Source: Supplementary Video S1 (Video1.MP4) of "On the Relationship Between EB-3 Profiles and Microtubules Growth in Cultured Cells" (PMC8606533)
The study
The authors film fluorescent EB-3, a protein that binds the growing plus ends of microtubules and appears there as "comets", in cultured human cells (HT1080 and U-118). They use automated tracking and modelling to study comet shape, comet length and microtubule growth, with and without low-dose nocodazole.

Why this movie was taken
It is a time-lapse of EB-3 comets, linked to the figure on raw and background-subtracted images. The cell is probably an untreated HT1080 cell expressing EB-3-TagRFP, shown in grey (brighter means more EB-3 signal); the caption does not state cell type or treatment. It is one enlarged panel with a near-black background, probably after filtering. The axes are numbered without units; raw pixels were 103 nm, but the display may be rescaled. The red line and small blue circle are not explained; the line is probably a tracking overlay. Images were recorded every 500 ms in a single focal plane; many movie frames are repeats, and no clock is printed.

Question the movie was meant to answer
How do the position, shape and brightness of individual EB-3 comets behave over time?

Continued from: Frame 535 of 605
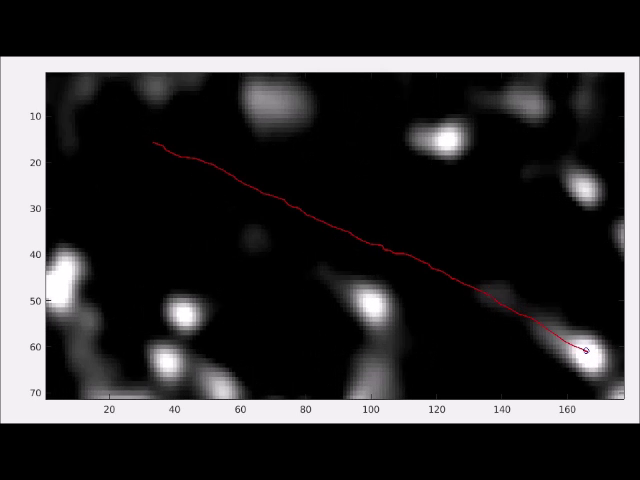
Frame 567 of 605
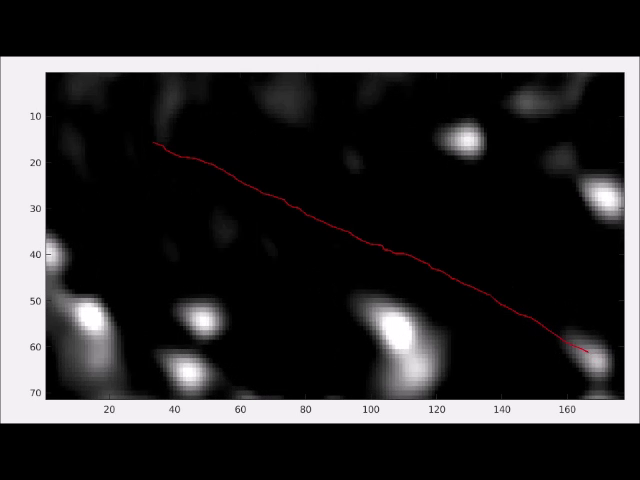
The tracked microtubule stops growing and then loses much of its EB-3. Its tail fades first while the tip no longer advances and stays bright for about three images (some 1.5 s at the stated interval), then the head dims sharply and remains weak. Binding sites probably kept maturing without replacement, the cap briefly outlasting growth; in purified systems too, binding sites decay after growth is cut off, before fast shrinkage begins (PMC4829414). Several neighbours stay bright or brighten, so a field-wide dimming cannot explain it, though a local focus change could. Shrinkage itself would be invisible here, so catastrophe is only possible.

At the trailing edge, the merged patch resolves into a weaker end moving backward out of view and a saturated one growing in the main direction, confirming overlap of oppositely growing ends. In the lower cytoplasm, diffuse signal condenses into a bright spot that travels in the main direction, at least as far as the bright comet behind it, until the two nearly join. It is probably an end resuming growth or entering focus while moving. The pair beside the file, the newer end and the rear comet, keep similar pace.

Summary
Growing microtubule ends recruit EB-3 to newly added lattice. As that lattice ages it loses its binding sites, so each growing end carries a bright head with a fading tail, while older microtubule stays dark. At frame 59 about a dozen ends carried EB-3, some overlapping.

From about frame 65 to 535 the tracked microtubule extended along the plotted path. Single steps were uneven, with a near-pause between frames 405 and 413, but its average pace was almost constant, and its head stayed bright while its core and tail changed. By frame 541 it had stopped, and by 561–567 its head had lost at least half its signal; shrinkage would be invisible.

Most neighbours grew in a similar direction, but some grew against or across it. Ends faded, reloaded and paused independently. One appeared within diffuse signal at frames 373–379 and then grew. A backward-growing comet and a forward-growing one overlapped near frame 425 and had separated by 471; the forward one was not seen approaching, so it may have started there. A shared dimming near frames 489–495 was probably optical or a display effect.

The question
The movie answers this partly. Position is clearest: the tracked comet advances along a nearly straight path, averaging 2.0, 1.9, 1.8 and 2.0 axis units per distinct image over frames 59–199, 199–329, 329–425 and 425–535, despite irregular steps. Shape is less stable: it is drawn out at 199 and 329, compact at 425 and weak at 567. Brightness also fluctuates: the tracked head's signal shows no correlation with its growth speed before the stall, and nearly all other long tracks likewise show no clear link, although the tracked end's final stall and fading do go together (535–567). In purified systems faster growth gives larger caps (PMC4829414), so saturation here may hide such a link. Saturation, overlap, filtering and focus limit the reading of shape and load, and the two axes are drawn at different scales. The streak seen at 355 separates by 379, and the broad patch at 425 has split by 445, so apparent lengthening can be two ends. With repeats removed there are about 80 distinct images, or 40 s; if one axis unit is one 103-nm pixel, the tracked end grows at about 0.4 µm/s, but that calibration is not confirmed.

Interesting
First, EB-3 outlasts growth at the tracked end: growth stops and the tail fades about three images before the head does (535–567). A stabilising cap may persist briefly after assembly stops. In purified systems, fast shrinkage begins when binding sites have fallen to about a fifth of their maximum (PMC4829414). Tail loss alone does not predict this, since the tail also vanished around 419–425 and growth continued. Confidence is moderate, since one event and possible defocus are involved. Imaging EB-3 with labelled tubulin in several focal planes, unsaturated, would show whether the end stalled or shrank.

Second, three ends advance in file (379–471), and their spacing changes as the front and rear ones slow and recover. They could follow a bundle or an older microtubule. Confidence is low to moderate, because parallel neighbours could look alike. Super-resolution tubulin imaging, then depletion of a cross-linker that bundles parallel microtubules, would test this; PRC1 would be a poor choice, as it prefers antiparallel pairs (PMC6616649).

Third, a spot condenses within the haze at frames 373–379, barely moves, then grows away (405). It could mark rescue or new nucleation. Confidence is low to moderate, because focus entry could look similar. Labelled tubulin would show whether a microtubule was already there; CLASP or γ-tubulin markers could then separate the two, and mapping repeated starts would reveal any preferred site.

